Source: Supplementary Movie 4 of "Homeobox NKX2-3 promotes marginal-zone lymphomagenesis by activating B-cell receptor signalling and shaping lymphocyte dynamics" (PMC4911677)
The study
The authors made transgenic mice (Eμ-NKX2-3, C57BL/6) expressing human NKX2-3 in lymphocytes, and examine what this does to B cells, including their signalling, adhesion and movement.

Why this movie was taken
It belongs to a set comparing wild-type (WT) and transgenic B cells from mice of 6, 12 and 18 months, without or with chemokine; this one is 6 months, with CXCL12. Purified splenic B cells, WT labelled with SNARF-1 and transgenic with CFSE, were mixed 1:1 and settled on an artificial lipid bilayer containing ICAM-1 and coated with CXCL12. Left: DIC. Right: the same field by interference reflection microscopy (IRM, shown in cyan), used to detect cell contact with the membrane. Red dots and tails mark WT cells and their tracks; green mark transgenic cells. Caption: 15 min, 3 frames/sec (probably playback); methods: one image every 8 s. The file has 35 frames, so the real interval is unsure. No clock or scale bar.

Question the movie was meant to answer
How do WT and transgenic B cells from 6-month-old mice compare in shape, membrane contact and movement on ICAM-1 with CXCL12?

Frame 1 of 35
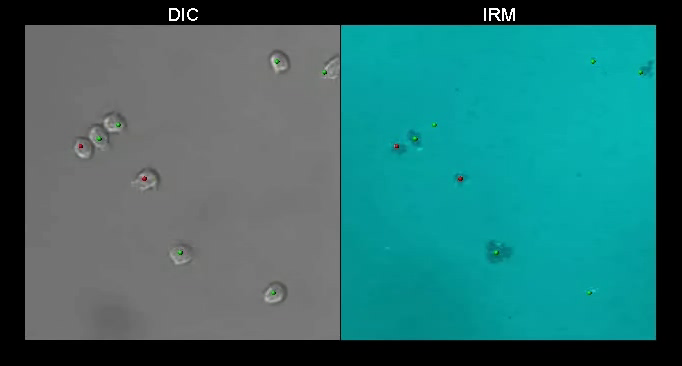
These are splenic B cells deciding whether to grip and crawl on a surface that imitates a vessel or stromal cell. From other work, CXCL12 on the bilayer engages CXCR4, whose Gαi and Rap1 signalling shifts the integrin LFA-1 into a high-affinity state; LFA-1 then binds ICAM-1 and couples to actin, so the cell flattens, polarises and migrates. The mixture asks whether NKX2-3 changes any of these steps, with WT neighbours as internal controls on the same membrane. IRM reports the result directly, because membrane held very close to the bilayer appears dark.

At this moment the cells are at different stages of engagement. The field holds six transgenic and two WT cells. One transgenic cell below the centre has already spread a broad, lobed contact, and another at the edge also adheres. Both WT cells have smaller contacts, and the isolated one has a ragged margin suggesting active protrusion. Three transgenic cells, including one in the trio of touching cells, show no clear dark footprint; one has only a bright spot, probably membrane near the bilayer but not tightly attached. Adhesion therefore varies within the transgenic group, and two WT cells are too few for comparison. No tracks exist yet, so movement cannot be judged.

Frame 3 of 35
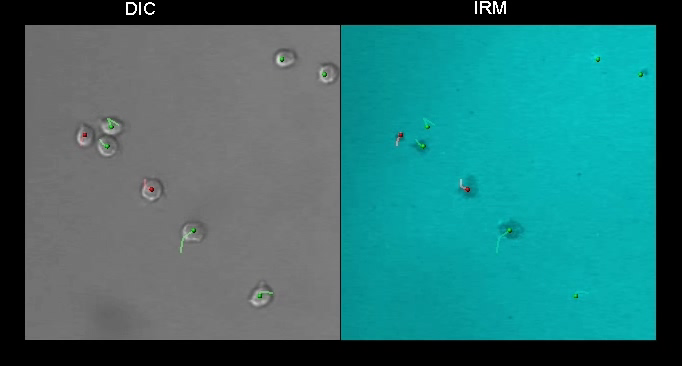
The cells are remodelling their adhesions as they begin to move, some gaining grip and others losing it. The spread transgenic cell below the centre travels about one cell diameter while keeping a broad dark IRM contact beneath it. This fits crawling in which LFA-1 bonds form at the front and release behind, probably driven by actin flow. The isolated WT cell pulls in its ragged margin and rounds up in DIC, yet its contact widens, so a rounder outline does not mean weaker adhesion.

The WT cell of the trio has moved and lost most of its footprint, while the adherent transgenic neighbour keeps its own. The transgenic cell near the edge rounds up and its contact shrinks, so grip is being lost in both genotypes. Two transgenic cells shift without a footprint, one reversing direction. Drift or jostling by neighbours could explain this, so track length alone does not demonstrate integrin-dependent crawling.

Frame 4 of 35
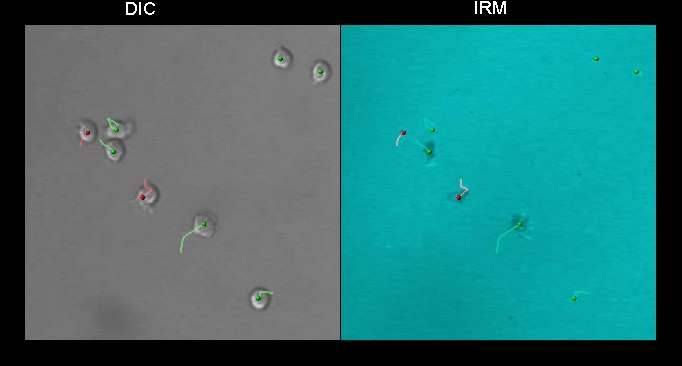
Protrusion and adhesion are coming apart here: cells push out membrane, but only some convert it into grip. The isolated WT cell extends ragged processes again and turns sharply, while its IRM contact shrinks and shifts toward the new heading. It probably releases LFA-1 bonds on one side as actin builds a new front on the other.

The adherent transgenic cell of the trio advances with a darker, elongated footprint. A bright IRM rim just ahead suggests leading membrane lying close to the bilayer but not tightly attached. The large transgenic cell keeps its course on a patchier contact, with bright streaks along one flank where membrane has probably lifted.

The upper transgenic cell of the trio extends a ruffled lobe away from its neighbours without any dark footprint, so its motility machinery is active although tight adhesion is not evident. The transgenic cell near the edge loses its last visible contact. Genotype alone therefore does not predict grip in this small sample.

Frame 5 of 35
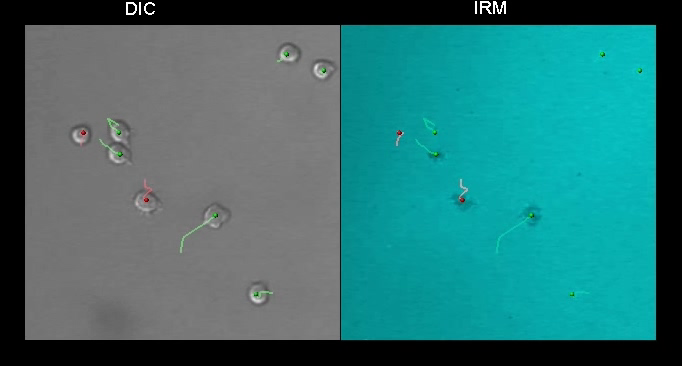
The isolated WT cell now turns protrusion into grip: its IRM contact broadens and darkens beneath a flattened body with a ragged margin, while the cell moves only slightly. Actin-driven spreading probably brought more LFA-1 within reach of ICAM-1, so the lost contact was part of a turn rather than detachment.

The large transgenic cell crawls at a pace that its contact area does not seem to set. It keeps its heading and again covers about 0.6 of a cell diameter, much as it did on a wider footprint in the opening frames. The contact changes little in area but becomes more compact, and its bright flank streaks disappear. Rapid renewal of LFA-1 bonds, front and back, probably matters more here than how much membrane is attached.

The adherent transgenic cell of the former trio shortens its footprint and shifts it sideways. The bright rim seen earlier did not become firm contact, so it was probably a transient protrusion rather than a committed front. Its upper neighbour withdraws the ruffled lobe, and the nearby WT cell rounds up and reverses, both without footprints, so the reversal could be passive.

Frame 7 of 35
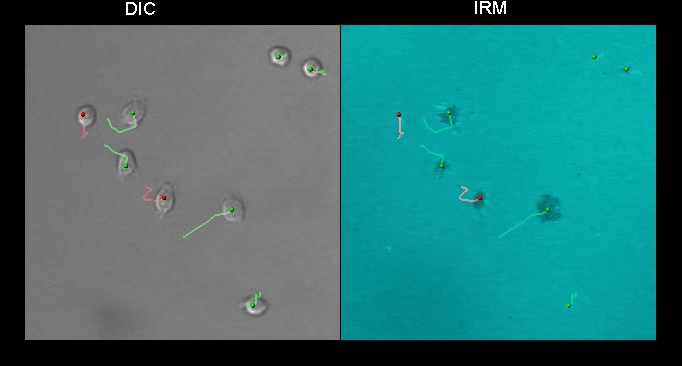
Several cells now commit to the membrane, and adhesion appears within one or two frames. The upper transgenic cell of the former trio, active but without grip until now, gains a small IRM contact and then spreads it into a broad, streaked footprint as its body flattens in DIC and it turns away from its neighbour. Its protrusions have probably reached enough ICAM-1 for LFA-1 bonds to reinforce one another. The adherent neighbour separates in the opposite direction, elongating on a smaller, paler contact.

The large transgenic cell roughly doubles its footprint into a wide, lobed contact and slows to about a third of a diameter per interval. Extensive adhesion may be restraining it, but the same cell moved twice as fast on a nearly as wide contact at the start, so area alone does not explain the slowing; slower bond release or a loss of front-rear polarity could.

The isolated WT cell moves sideways, then nearly stops, stretching across its path on a compact dark contact, with ragged processes at both ends, perhaps competing fronts. The other WT cell keeps moving without a footprint, so weak attachment or drift remains possible. Several transgenic cells likewise lack substantial contacts.

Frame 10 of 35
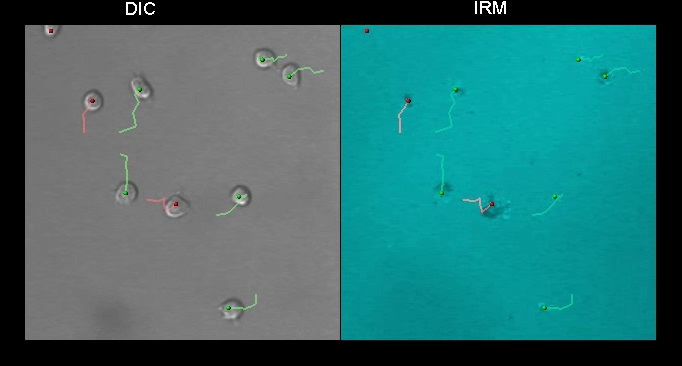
The adhesive state is turning over within individual cells, so loss of grip and new attachment occur side by side. The large transgenic cell drops most of its broad IRM footprint within two intervals (the IRM panel shows one image twice, at frames 8 and 9, so the loss cannot be timed more closely). It advances on the small remnant, then rounds up and slips back once no dark contact is evident. LFA-1 bonds probably released faster than new ones formed, leaving the cell without traction.

The isolated WT cell resolves its competing fronts: it turns, flattens and spreads a wide footprint, with bright streaks beyond one edge where membrane is probably near the bilayer but not tightly attached. The other WT cell gains a small contact, then nearly stops.

Among transgenic cells, the upper one of the former trio keeps moving as its contact shrinks, while the adherent one widens its contact and crawls on toward the isolated WT cell. One of the upper pair elongates before forming a footprint. The cell near the lower edge protrudes and travels with only a bright spot. A third WT cell is entering, too incomplete to judge.

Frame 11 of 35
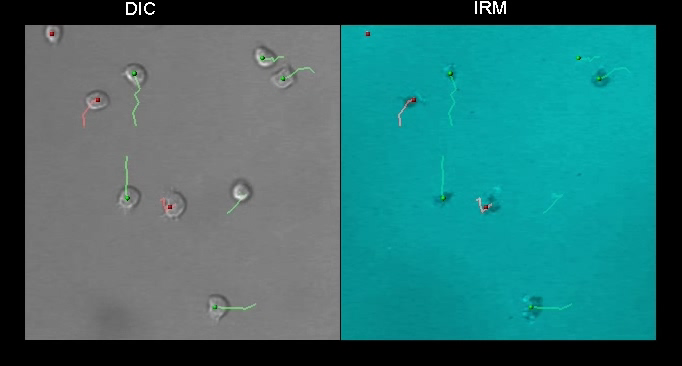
Attachment now spreads to cells that were barely touching. The transgenic cell near the lower edge, which had been travelling on a bright spot alone, lays down a patchy dark contact broken by bright areas as it advances. LFA-1 is probably binding ICAM-1 in scattered patches, with loosely apposed membrane between them. In the upper pair, one transgenic cell flattens over a broader footprint while its partner changes shape without one. The WT cell from the former trio elongates over a larger contact and moves only slightly, so its earlier motion has turned into adhesion.

The isolated WT cell edges back with short processes around its margin. Its wide footprint breaks into smaller lobes, and the bright membrane shifts to another side, suggesting that it has not settled on one front. The upper transgenic cell of the former trio moves furthest, on a small contact, consistent with limited grip supporting crawling. The large transgenic cell remains round and without a dark contact; its missing marker is a tracking gap.

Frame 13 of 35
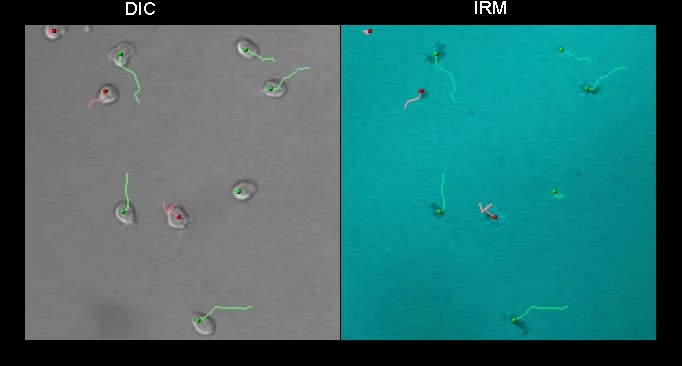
Adhesion and crawling now come together in four transgenic cells. The upper one of the former trio flattens over a broad, lobed IRM contact yet still advances more than half a cell diameter in one frame and about half in the next. A wide contact therefore need not slow a cell; how quickly LFA-1 bonds turn over probably matters more than area. The lower-edge cell turns as its bright patches disappear and its contact becomes smaller, then elongated, so loosely apposed membrane has probably either attached or withdrawn. The adherent one in the upper pair elongates over a darker contact, and the adherent one of the former trio moves more slowly over a contact that is contracting.

The WT cell of the former trio rounds up as its contact shrinks to a small dark patch, which it keeps while it moves, so a little firm adhesion is enough to accompany its progress. The isolated WT cell first narrows as its footprint collapses, then rounds over a contact that is still small and shifts about half a diameter, with bright streaks at its margin; contraction probably cleared old bonds before a new front formed. The large transgenic cell elongates without a dark contact, so shape change again occurs without firm grip.

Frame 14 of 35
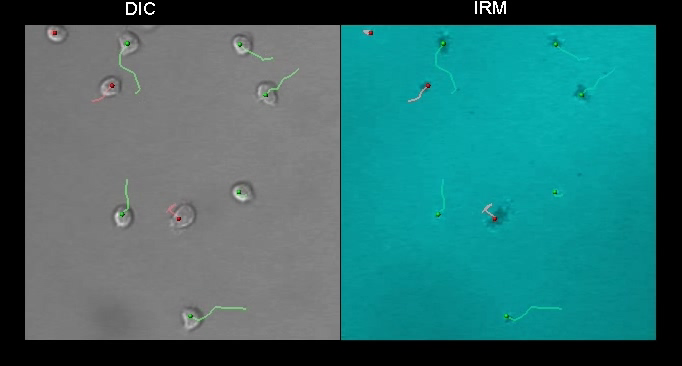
The cells trade grip again, fast enough for a whole footprint to appear or vanish between consecutive images. The isolated WT cell turns its small contact into a broad, lobed one while its body flattens and its position barely changes. Bright IRM streaks lie beyond opposite ends of the contact, where membrane is probably close but not tightly bound. It therefore seems to be spreading in several directions, with actin pushing outward and LFA-1 engaging behind, rather than following one front.

Two transgenic cells do the reverse. The adherent one of the former trio rounds up and stalls as its dark contact disappears. The lower-edge cell loses its footprint too, yet stays angular and shifts slightly, so it keeps a polarised shape without evident grip. In the upper pair, the previously unattached transgenic cell gains a contact while its partner broadens its own, and both advance. The upper cell of the former trio keeps crawling on a smaller contact. Exchange between grip and release thus continues in both genotypes.

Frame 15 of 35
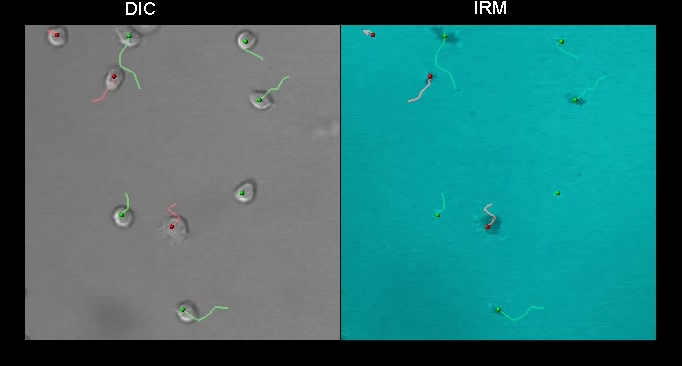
The isolated WT cell begins to resolve its multidirectional spreading into one advancing side. Its lobed IRM contact fills into a single, darker and larger patch as the cell turns and moves about half a diameter. A fringe of ragged processes reaches ahead in DIC, with bright streaks beneath where membrane is probably near the bilayer but not tightly bound. LFA-1 has probably engaged across the gaps between lobes while actin pushes one side outward.

The WT cell of the former trio elongates along its path and advances on the same small dark contact it has kept since rounding up, so modest adhesion suffices for steady movement. The upper transgenic cell beside it advances over a darker, lobed footprint. The upper pair splits: one transgenic cell rounds up and loses its recent contact, while its partner elongates over a compact one. The two transgenic cells flanking the isolated WT cell both lack dark footprints now, although one becomes pointed, showing again that shape change does not require firm grip.

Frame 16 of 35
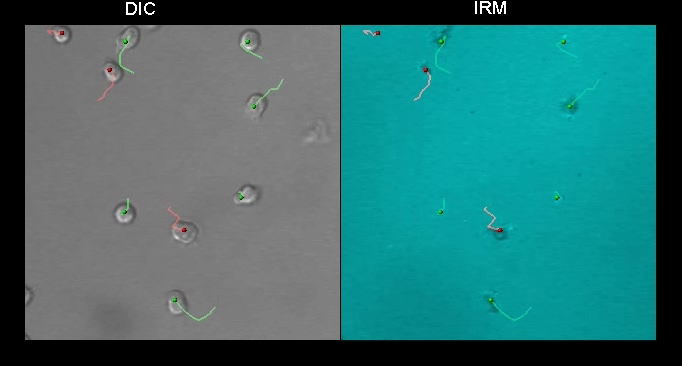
The isolated WT cell abandons its newest front instead of crawling behind it. It withdraws the ragged fringe, rounds up and shifts sideways by about half a diameter rather than toward the fringe, while its IRM contact shrinks by nearly half to a patch with a paler centre. A bright streak now lies beyond the margin opposite the old fringe, where membrane is probably probing close to the bilayer. This corrects my last note: the fringe was another transient protrusion, perhaps because too little LFA-1 engaged beneath it before the cell contracted.

The lower-edge transgenic cell succeeds, elongating and advancing about half a diameter as a small dark contact returns behind bright leading membrane. The adherent transgenic cell of the upper pair also keeps its heading over a broad, somewhat diffuse footprint. The upper transgenic cell of the former trio backs up slightly on a reduced contact, and its WT neighbour moves on over its small dark contact. Persistence differs between these cells, but they are too few to attribute it to NKX2-3.

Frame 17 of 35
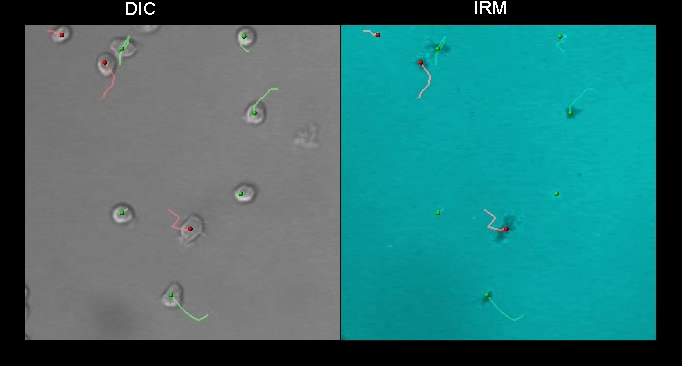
The isolated WT cell swings back from contraction to spreading, regaining within one frame the grip it had just given up. Its reduced IRM patch becomes a broad, two-lobed footprint under a flattened, ragged body. The lobes lie across its direction of travel, with faint bright flecks beyond both ends, while the cell shifts only about a quarter of a diameter. Actin is probably pushing two opposed fronts while LFA-1 engages behind each, so this cell is cycling between spreading and retraction without lasting polarity.

The upper transgenic cell of the former trio behaves similarly: it flattens with ragged edges over a star-shaped contact of much the same area as it backs further along its own path. Its WT neighbour keeps moving as its own contact grows, so it is gaining traction without pausing.

Two transgenic crawlers hold their general headings on compact contacts. The lower-edge cell loses the bright membrane ahead, which either attached or withdrew, and the upper-pair cell rounds up as its diffuse footprint condenses. Multidirectional spreading thus occurs in both genotypes.

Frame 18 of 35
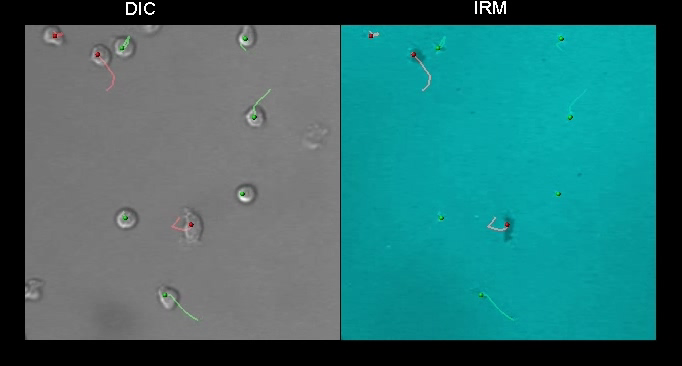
Grip now drops away in the transgenic cells while the WT cells keep it. The three transgenic cells with dark IRM contacts in the last frame all lose them. The upper cell of the former trio rounds up as its lobed footprint vanishes, so its multidirectional spreading ended in release. The upper-pair crawler barely advances, while the lower-edge cell stays tapered and edges on with faint bright membrane ahead, perhaps a protrusion not yet bound. LFA-1 bonds have probably released faster than they were replaced. A focus shift is unlikely to explain it, because WT contacts remain dark.

The WT cell of the former trio widens its compact footprint a little more as it moves on about half a diameter, so adhesion and movement continue to go together. The isolated WT cell narrows its two lobes into one elongated contact, ragged at both ends, and hardly moves, so it still lacks a dominant front.

This WT-transgenic split covers one interval and few cells, and earlier losses reversed within a few frames.

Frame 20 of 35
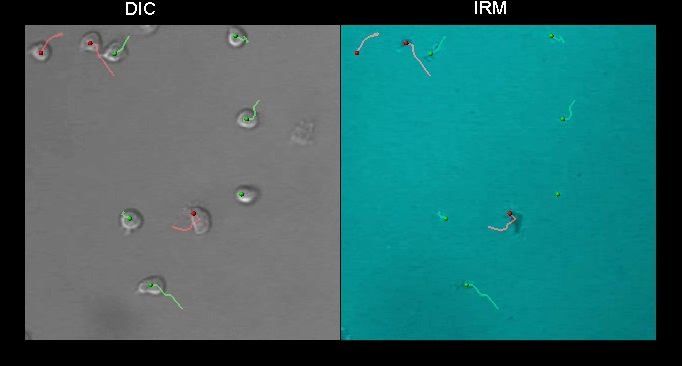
Transgenic cells still have little grip two frames later, so the WT-transgenic split persists, with one transgenic cell perhaps beginning to reattach. The lower-edge cell first broadens into an angular shape without a clear footprint. It then elongates and advances, covering about a cell diameter overall, as a faint, small dark IRM contact returns, so protrusion probably came before firm LFA-1 binding. The upper transgenic cell of the former trio flattens and moves on about half a diameter without a convincing dark contact. Its WT neighbour keeps a shrinking footprint while advancing the other way.

The isolated WT cell spreads into a broad, lobed contact with bright flecks along one side, then draws it into a narrow patch and reverses part of its step. Contraction has again apparently overtaken a new front.

The transgenic cells flanking it extend small processes without dark contacts; one withdraws its process. The third WT cell travels about a diameter without evident grip, so drift remains possible and the split does not hold for every WT cell.

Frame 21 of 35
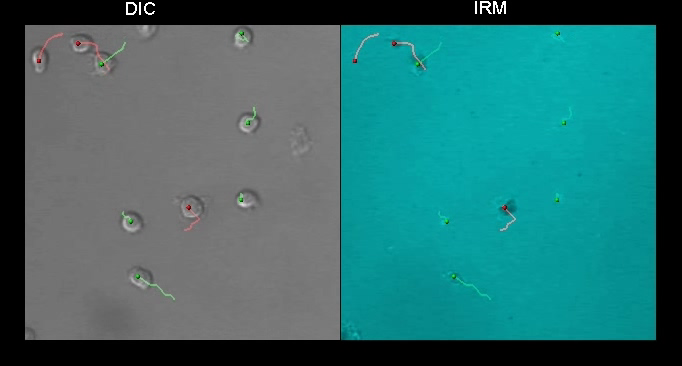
The isolated WT cell now follows its protrusion. The body rounds up but shifts about half a diameter toward the side that carried the ragged fringe, and its narrow IRM contact becomes a compact, broader patch beneath the new position. Faint bright flecks ahead suggest that membrane is still probing there. LFA-1 probably engaged under the front while the old flank released. This revises my last note, because contraction seems to have carried the cell forward rather than ending that front.

The upper transgenic cell of the former trio ends the WT-transgenic split by re-engaging in one interval: it advances about three-quarters of a diameter as it flattens with a ragged margin over a new, broad dark contact. The split lasted about three frames, so it was a temporary release rather than a stable genotype difference. Its WT neighbour elongates and continues the other way as its footprint fades.

The lower-edge transgenic cell advances by a similar distance but shortens and rounds, with little dark contact left, consistent with its rear being drawn in. The third WT cell elongates along its path without clear grip. The transgenic cells flanking the isolated WT cell barely move.

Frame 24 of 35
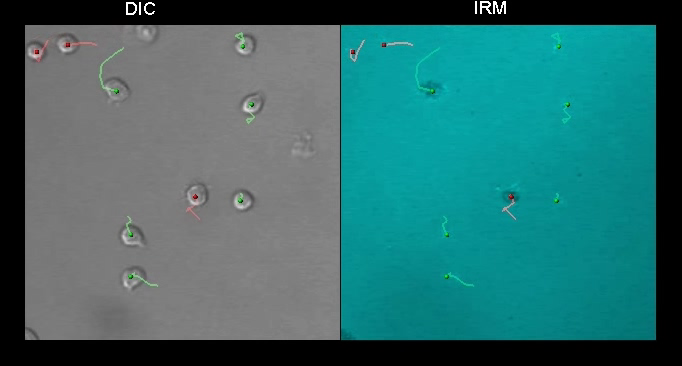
The isolated WT cell makes a front, loses it and makes another, so the forward step in my last note was not lasting polarity. It first elongates and edges back as its dark IRM contact nearly disappears. It then turns, re-engages over an elongated contact and moves about two-thirds of a diameter, before rounding over a compact contact with bright streaks ahead. Contraction probably cleared old LFA-1 bonds before actin pushed out new membrane.

The upper transgenic cell of the former trio turns without stalling. It narrows to a crescent on a small contact, advances about half a diameter per interval, then swings away from a bright, loosely apposed flank and spreads over a broader dark footprint.

Elsewhere, the lower-edge transgenic cell stalls without clear grip. Its transgenic neighbour moves over half a diameter toward it, extending a process, while one of the upper pair reverses. Both lack convincing dark contacts, as do the other two WT cells, so weak adhesion or drift remains possible.

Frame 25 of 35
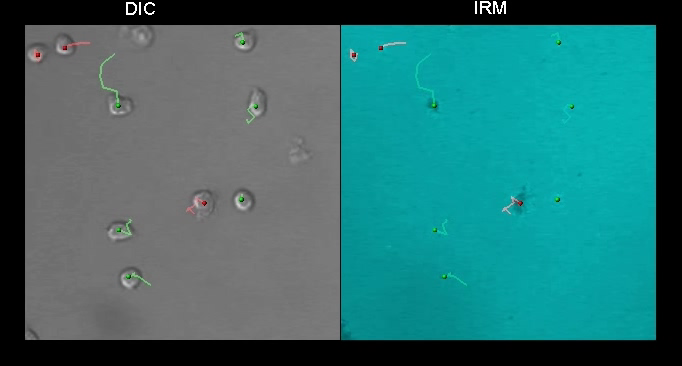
The isolated WT cell abandons the side where it was probing and spreads elsewhere. It moves about half a diameter away from the bright IRM streaks, which largely disappear, while its compact contact becomes a wider, patchier one with lobes lying across its path beneath a flattened, ragged body. The streaks I placed "ahead" therefore did not mark its next front; that loosely apposed membrane was probably withdrawn as LFA-1 engaged on other sides.

The upper transgenic cell of the former trio takes the opposite course, drawing its broad footprint into a small dark patch as it turns and advances about two-thirds of a diameter. Rapid release of old bonds probably lets it move while keeping some traction.

The transgenic cell that approached the lower-edge cell pulls in its process and swings away by over half a diameter. It has no dark contact, so drift may contribute. One upper-pair cell elongates without evident grip, again separating shape change from firm adhesion.

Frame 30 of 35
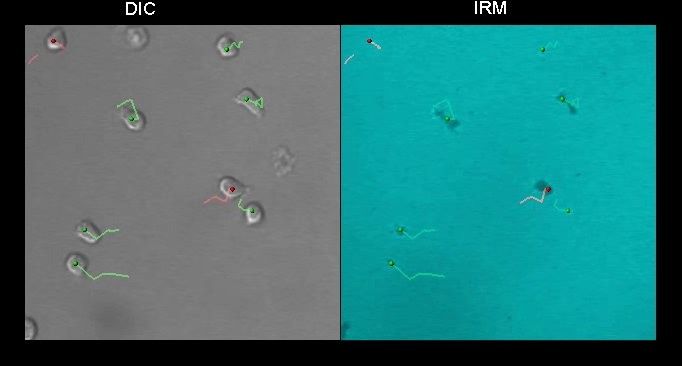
Contact with a neighbour may now be steering the isolated WT cell. It advances on its wide footprint until bright, loosely apposed membrane lies between it and the transgenic cell beside it. Its dark IRM contact then almost vanishes as the two bodies meet, and it turns to rebuild a compact contact on the side facing away, leaving a thin process toward the neighbour. LFA-1 bonds probably released before a new front engaged, though earlier turns happened without any collision.

The upper transgenic cell of the former trio repeatedly spreads, compacts and re-spreads, ending with two dark lobes under an elongated body. In the upper pair, one transgenic cell flattens and regains grip after several frames without it; its partner only changes shape.

The lower two transgenic cells travel one and a half to more than two diameters, one on a small contact that appeared on the way. Loose debris drifts the same way but less far, so flow may contribute; the isolated WT cell and the former-trio transgenic cell progress against it, supporting active crawling in both genotypes.

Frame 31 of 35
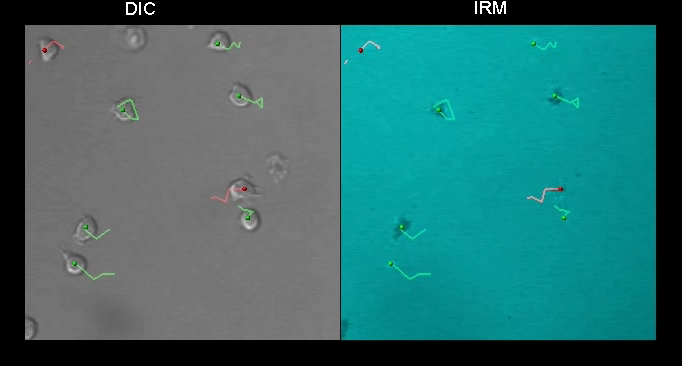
The isolated WT cell gives up the contact it had just built away from its transgenic neighbour. Its compact IRM footprint vanishes within one interval while the body moves about half a diameter off that site, ragged in DIC, with only faint bright, loosely apposed membrane beneath. LFA-1 bonds probably released as actin pushed out elsewhere. Because the cell stays alongside the neighbour instead of leaving, my suggestion that contact was steering it is weakened.

The lower two transgenic cells halt together. One spreads a broad, ragged dark footprint, so new grip probably anchors it; the other extends a pointed process without evident footprint. Loose debris still drifts, so flow alone does not explain their earlier runs, and weak tethers may hold the second cell.

The former-trio transgenic cell condenses its two lobes into one small contact and turns back over its own path by about half a diameter. The adherent upper-pair cell shortens over a compact contact as it advances.

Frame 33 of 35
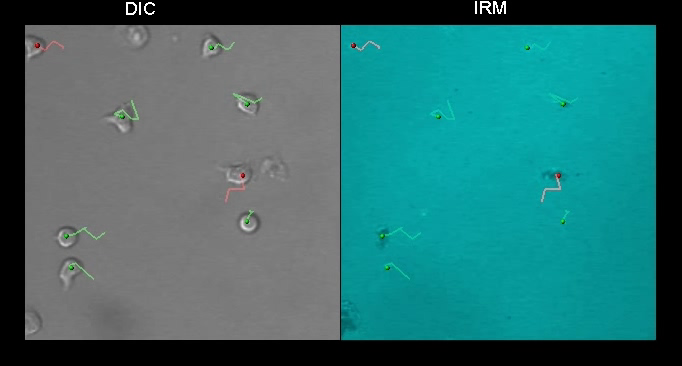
The isolated WT cell finally pairs a new grip with escape from its transgenic neighbour. It first moves about two-thirds of a diameter away as a compact IRM contact appears beneath it. It then nearly stops and redistributes this contact into a wide, lobed one of similar area, with a ragged process at one end. LFA-1 probably engaged during the step, after which new bonds at the sides roughly replaced those lost beneath the centre. The separation keeps contact steering possible, but one delayed departure cannot establish it.

The former-trio transgenic cell loses grip stepwise: its contact breaks into patches beside bright, loosely apposed membrane, then disappears while the body puts out pointed lobes. The adherent upper-pair cell first edges forward on a broad contact, then reverses by about 0.8 of a diameter as that footprint shrinks to a remnant.

My suggestion that new grip anchored the lower transgenic crawler was wrong; it advances about one diameter while condensing that footprint and rounding up. Its companion withdraws one process and extends another on the opposite side, without evident footprint, so it repolarises but gains little ground.

